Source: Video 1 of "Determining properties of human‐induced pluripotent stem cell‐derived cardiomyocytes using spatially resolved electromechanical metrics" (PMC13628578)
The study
The authors film small tissues of human iPSC-derived heart muscle cells, with and without drugs, measure their electrical activity and contraction, and adjust a cell-by-cell computer model to these measurements to estimate properties of the cells.

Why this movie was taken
It is an example of a baseline recording without drug (Chip C1), shown with the matching simulation. Top, "Experiment": a tissue made only of WTC-line cardiomyocytes, 2 days old, in a moulded plastic trough, stained with the voltage-sensitive dye BeRST-1 (brighter when the membrane depolarises) and filmed through a 4x objective. Bottom, "Model": a single sheet of brick-shaped model cells, 25 by 8 µm at rest, laid out from the dye image; colour gives each cell's membrane potential and black means no cells. The printed clock runs from 0 to 500 ms over 51 frames, so about 10 ms per frame. No scale bar; the paper gives a maximum chip length of about 1500 µm.

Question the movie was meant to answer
How does membrane voltage vary over the tissue in space and time, and how do the recording and the simulation compare?

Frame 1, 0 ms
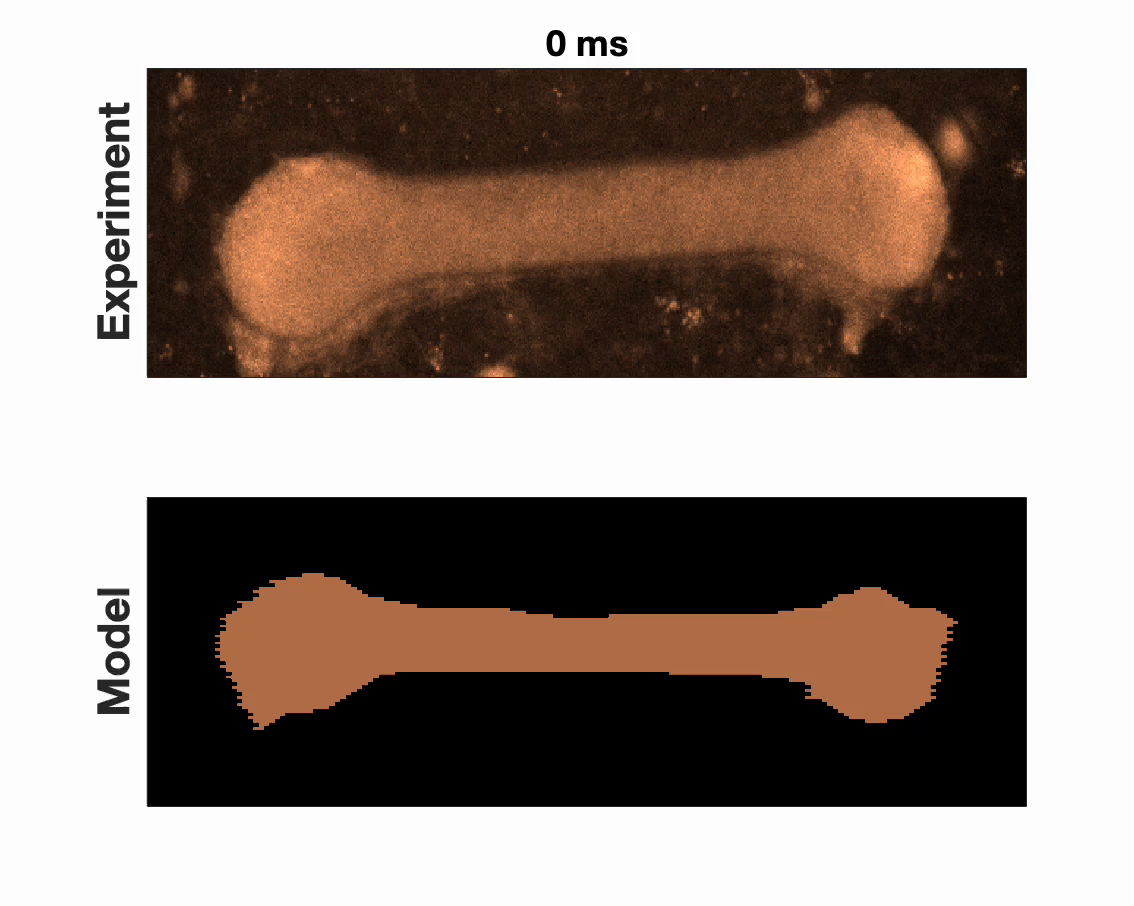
This tissue is a dumbbell-shaped strip of human heart muscle, with a narrow shaft joining two broad knobs. Cardiomyocytes like these normally fire when Na⁺ current drives a rapid upstroke; L-type Ca²⁺ current then sustains depolarisation and triggers Ca²⁺ release and contraction, before K⁺ currents repolarise the membrane. Gap junctions carry the depolarisation from cell to cell. iPSC-derived cells are immature, usually with weak inward-rectifier K⁺ current, and often beat spontaneously; the frame cannot show whether this tissue is paced.

The drug-free recording tests how synchronously the tissue depolarises and recovers, and whether the fitted model reproduces it. At the 5–20 cm/s reported for similar tissues, a wave would cross about 1.5 mm in roughly 8–30 ms, so activation may span only one to three frames.

The tissue is probably at rest between beats, though one frame cannot establish this. BeRST-1 fluorescence shows no sharp activation front; the brighter knobs more likely reflect thicker tissue or more dye than depolarisation, since raw intensity is not absolute voltage. The model cells share essentially one potential throughout shaft and knobs, so no wave is crossing the simulated sheet. Later frames must supply the change from this baseline.

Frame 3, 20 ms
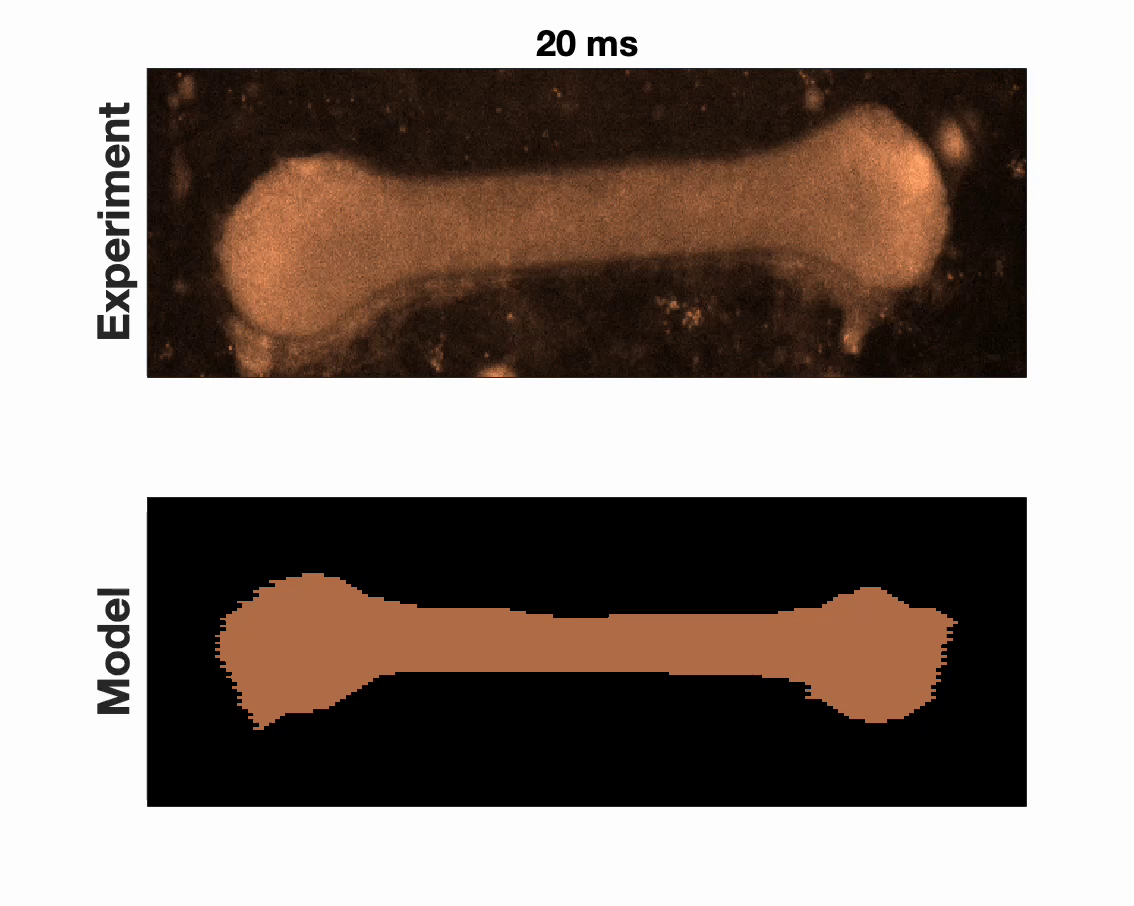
The tissue shows no resolvable change in membrane potential over these 20 ms, so there is still no evidence of an upstroke. Neither knob nor the shaft develops a BeRST-1 front, and the tissue does not visibly shorten. The slight dimming also affects the area around the tissue, so it cannot be read as repolarisation. The simulated cells likewise keep a uniform, unchanged potential.

This steadiness fits cells between beats, when inward and outward currents nearly balance. Any slow pacemaker drift, typical of iPSC-derived cardiomyocytes, would probably be only a few millivolts here and too small for the raw fluorescence to reveal. A long Ca²⁺-supported plateau could look equally flat over such a short time, so rest remains the likelier reading but is not proven. A coming rise in signal would support rest; a gradual fall without one would point to repolarisation.

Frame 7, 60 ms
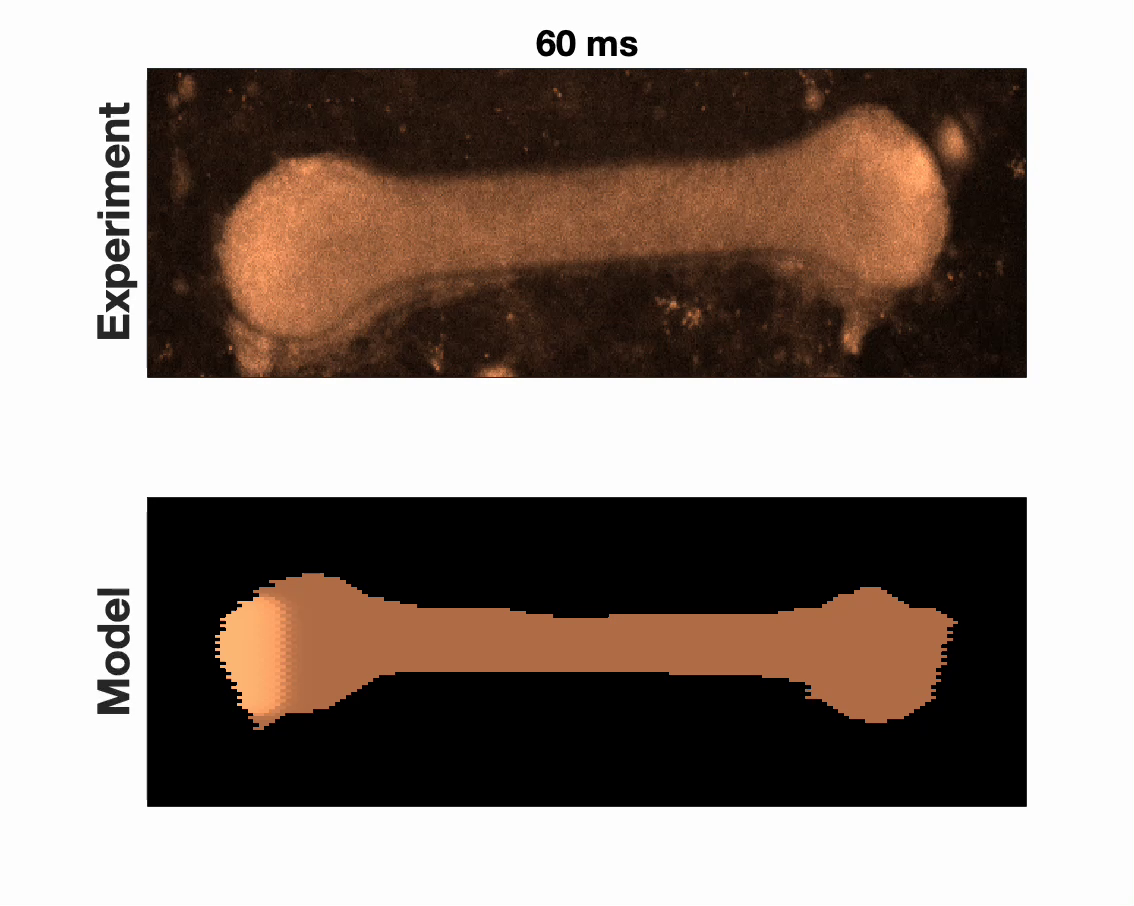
The simulated tissue has begun an action potential: within the last 10 ms, model cells at the outer end of its larger knob jump to a strongly depolarised potential, while the shaft and far knob stay at baseline. This confirms that the model was at rest. The rapid jump fits regenerative Na⁺ current. The boundary grades over only a few cell lengths and is stepped along the brick-like cells, as expected when local current passes through gap junctions and charges resting neighbours towards threshold. Its nearly straight edge, with the knob's upper and lower margins still at rest, suggests a stimulus zone imposed by the modellers rather than a spontaneous focus.

The living tissue starts to depolarise at the same end and within the same 10 ms. BeRST-1 in the outer part of that knob rises about 6% relative to the rest of the tissue, which had stayed even within about 1% until now. The shaft and far knob do not rise with it, so this is local activation rather than brightness flicker. The match in site and time may be partly built in, if the modellers placed their stimulus where the recording fired. The tissue has not moved yet.

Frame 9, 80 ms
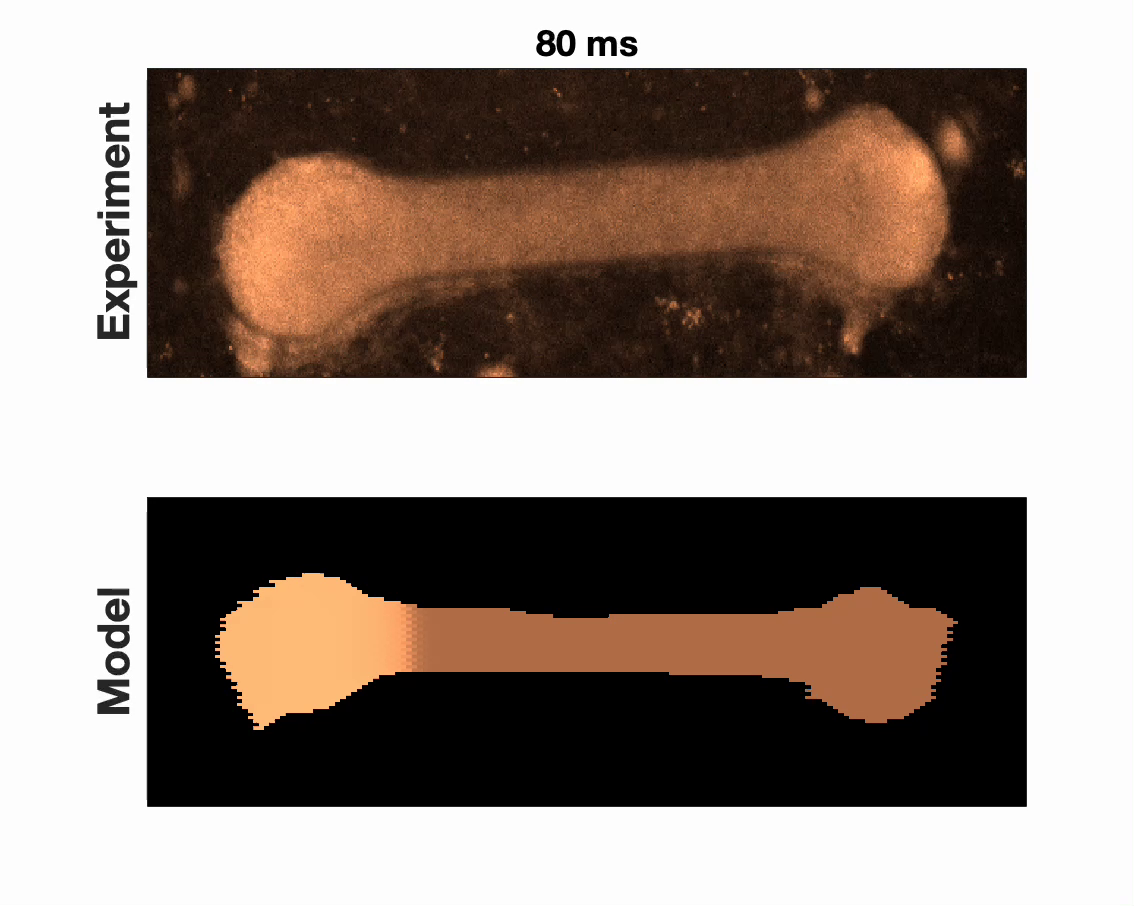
The simulated tissue now sustains a travelling action potential: depolarisation has spread from the outer end of the larger knob into the start of the shaft, advancing about equally in each 10 ms step. Cells at the knob's upper margin fire late, then the front straightens across the shaft. Cells behind it stay depolarised, consistent with Ca²⁺ current holding a plateau, while those ahead remain at rest until gap-junction current brings them to threshold. The front covers about five and a half 25 µm cells per 10 ms, or roughly 1.4 cm/s, slower than the first note expected.

The living tissue carries the same wave. BeRST-1 across the whole starting knob is now about 15% above the resting far half, and the step between them lies at the start of the shaft, level with the model's front to within a few milliseconds. The living front looks less sharp, partly because a 10 ms frame blurs a moving upstroke. The knob's outer margin has also shifted outward by about 3 µm, the first mechanical response, some 10–20 ms after these cells fired, as expected if Ca²⁺ release is starting contraction.

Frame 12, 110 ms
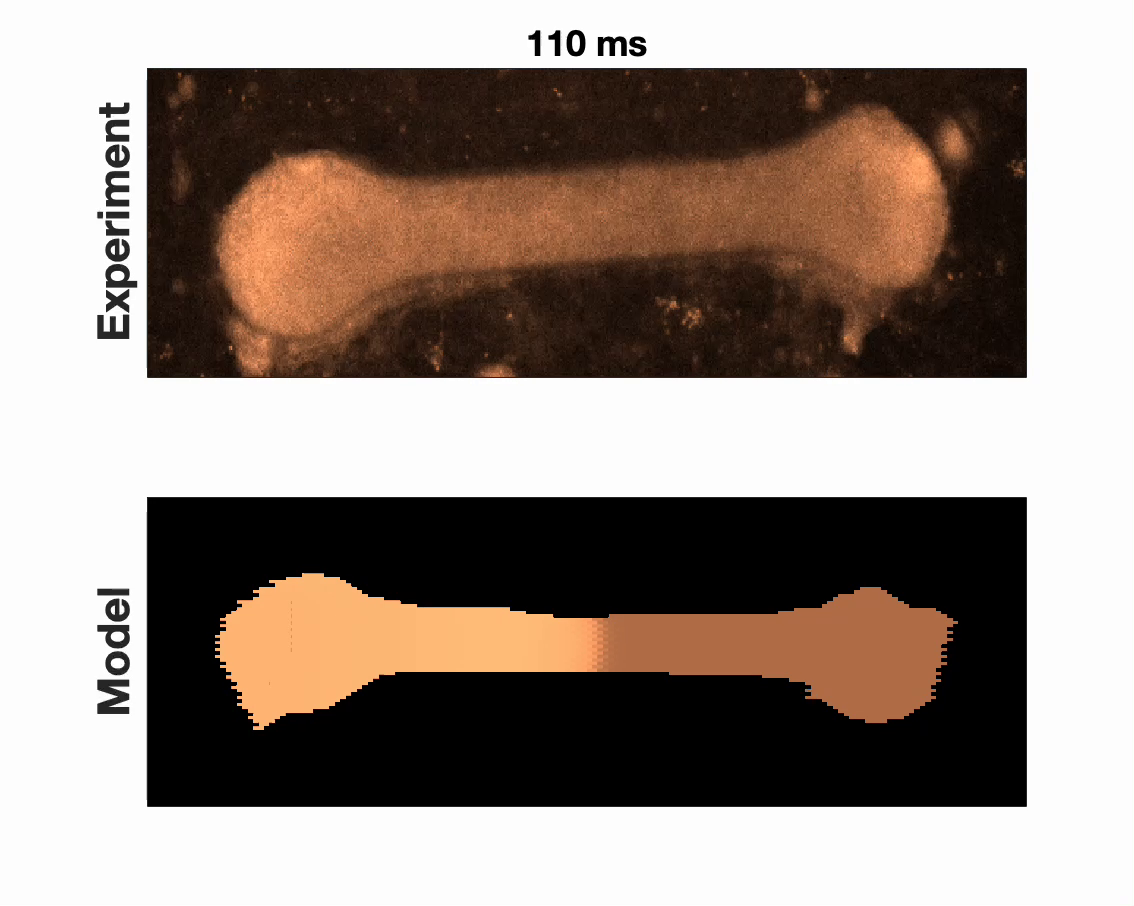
The simulated action potential is travelling down the shaft at constant speed, still about 1.4 cm/s, and has reached about halfway along the tissue. The front stays flat and only a few cells wide, so each row receives about as much gap-junction current as it passes on. The shaft's slight narrowing therefore hardly matters. Such slow conduction suggests weak coupling, limited Na⁺ current, or both in the fitted model, though the movie cannot separate them. Cells in the starting knob have fallen slightly from their peak, probably early repolarisation as Na⁺ channels inactivate while Ca²⁺ current supports the plateau.

The living wave runs alongside it at nearly the same speed. The BeRST-1 step has moved just past mid-shaft, with everything behind it about 15% brighter than the resting part ahead. Whole-image flicker raises and lowers both sides together, so it partly hides the step by eye without removing it. The starting knob's outer margin now sits about 10 µm farther out than at rest, while the far knob has not moved. Contraction is therefore following the electrical wave rather than starting everywhere together.

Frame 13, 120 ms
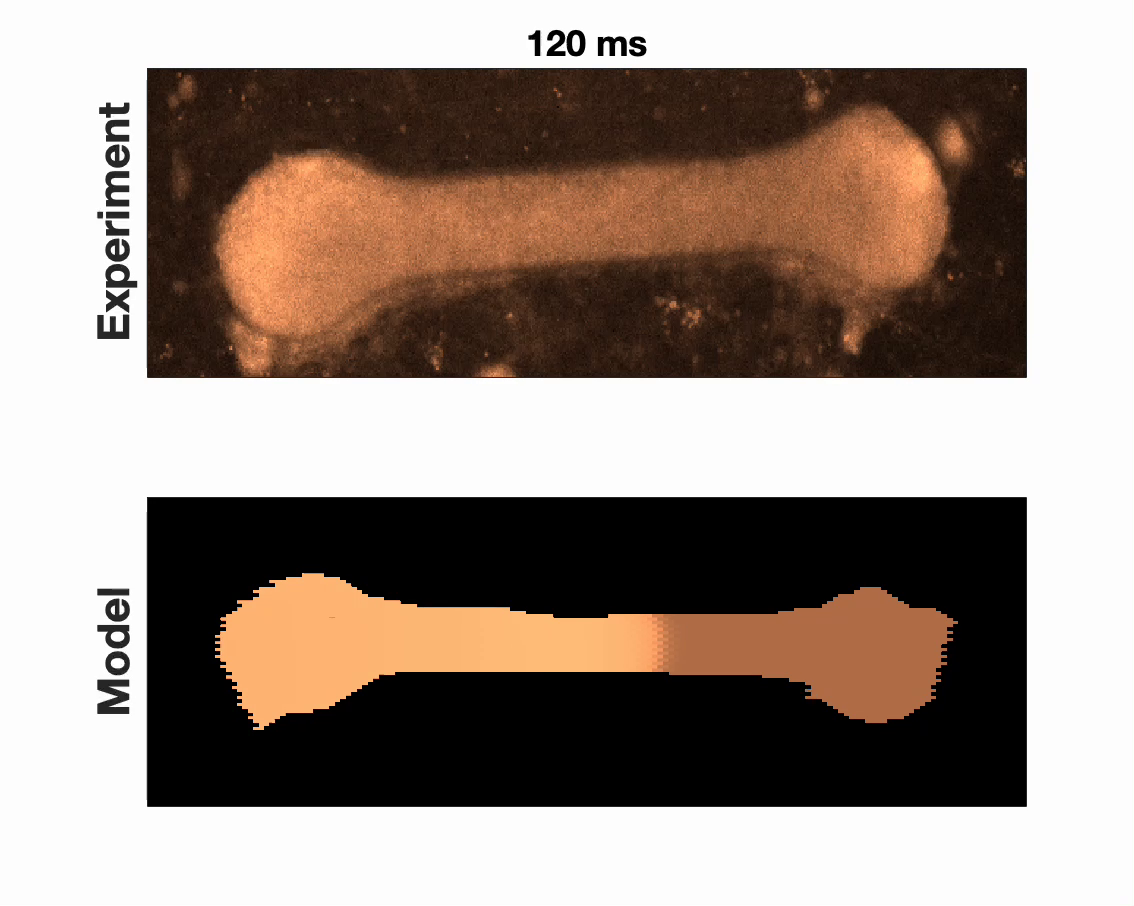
The simulated action potential keeps moving steadily, and its front is now about three-fifths of the way along the tissue. The last 10 ms carried it another five to six 25 µm cell lengths, or a little under 2 ms per cell. If this speed holds, the far end will fire in roughly 50 ms. A crest of highest potential follows just behind the front, while cells nearer the starting knob sit slightly lower. Each cell therefore probably repeats the same overshoot and early decline in turn, so the tissue's voltage pattern is mostly activation delay laid out in space.

The living front also stands about three-fifths of the way along. BeRST-1 brightens over the whole image in this frame, including the surroundings and the far knob that has yet to fire, but the 15% step between activated and resting muscle is unchanged. The activated signal has persisted since 80 ms, so this is a true propagated action potential. The starting knob's margin is still moving slightly outward, about 11 µm from rest.

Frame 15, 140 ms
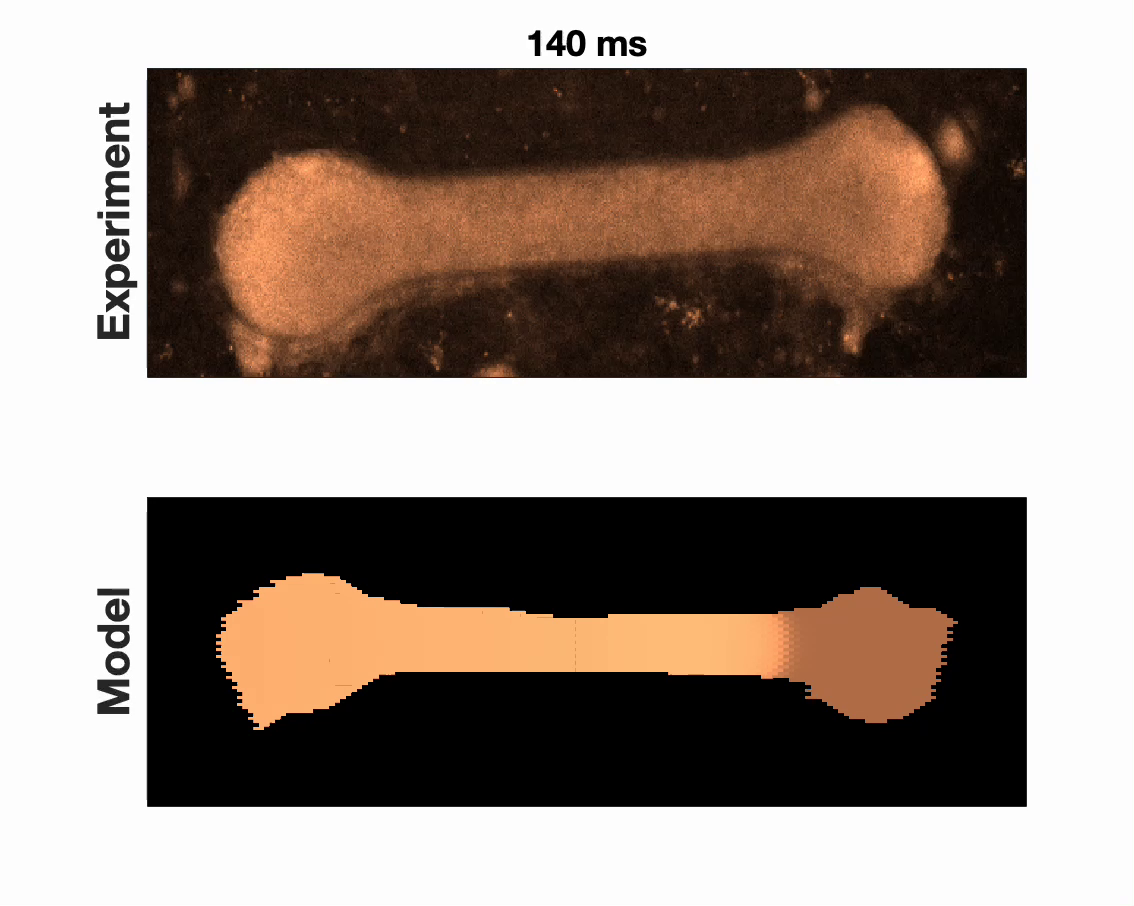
The simulated action potential has reached the mouth of the far knob at unchanged speed, about 140 µm per 10 ms by the size of its own cells. The knob should now test coupling: where tissue widens, the front's gap-junction current must charge more resting cells, so it could slow or curve. The model's front is still straight and the knob at rest, so no delay shows yet. Starting-knob cells remain strongly depolarised, so the early decline is leading into a plateau. Thin breaks have opened between a column of model cells in mid-shaft, probably from slight cell movement, though a drawing effect is possible.

The living front has reached nearly the same place but appears to slow. Until about 130 ms it ran slightly ahead of the model's; it is now level or just behind, having advanced only about 80 µm in the last 10 ms. Loading by the widening tissue could explain this. BeRST-1 dims everywhere, surroundings included, yet the activated muscle stays about 15% brighter than the far knob. Shaft tissue just behind the front has probably shifted a few micrometres towards the starting knob, as if the contracting half is pulling on muscle that has only just fired.

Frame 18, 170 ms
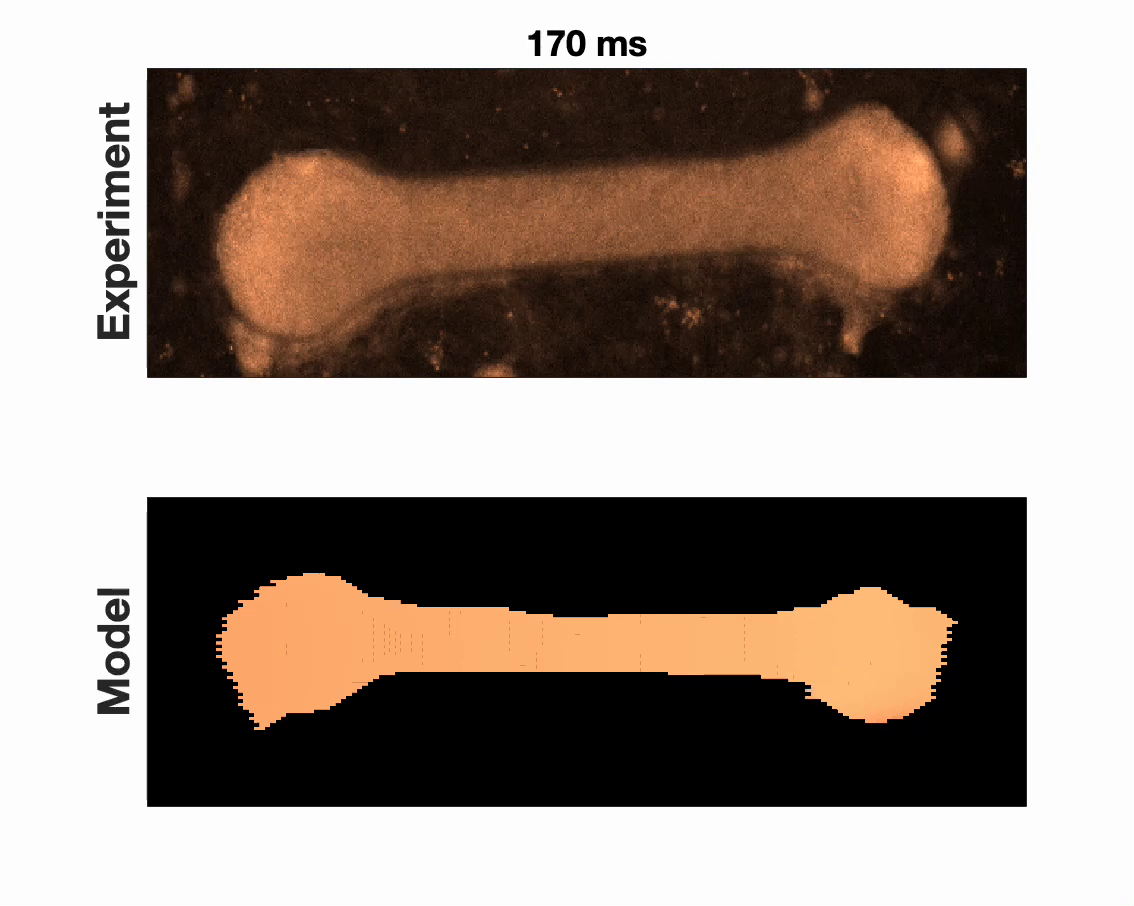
The simulated action potential has now captured the entire tissue, about 110 ms after the first knob fired. Entering the far knob, the front bowed forward. Its centre kept advancing about 140–150 µm per 10 ms while the flanks lagged, and cells at the lower margin were still finishing their upstroke at 170 ms. The extra resting cells therefore delayed the knob's sides but caused no measurable slowing along its axis. Sideways spread also probably crosses more gap junctions per distance, because the model cells are only 8 µm wide. With no front left, the remaining gradient reflects each cell's time since firing. The model's outline barely changes.

The living tissue is also activated end to end by about 170 ms. Its front crossed the mouth of the far knob nearly straight, without the model's bow, but at only about 1.1 cm/s compared with 1.4 cm/s in the shaft. This fits the added load of wider tissue, although faster sideways coupling than in the model may have kept the front flat. The starting knob's margin now sits about 13 µm outward. Part of the shaft has been drawn some 5–7 µm towards it, while the far knob, just activated, has not yet moved.

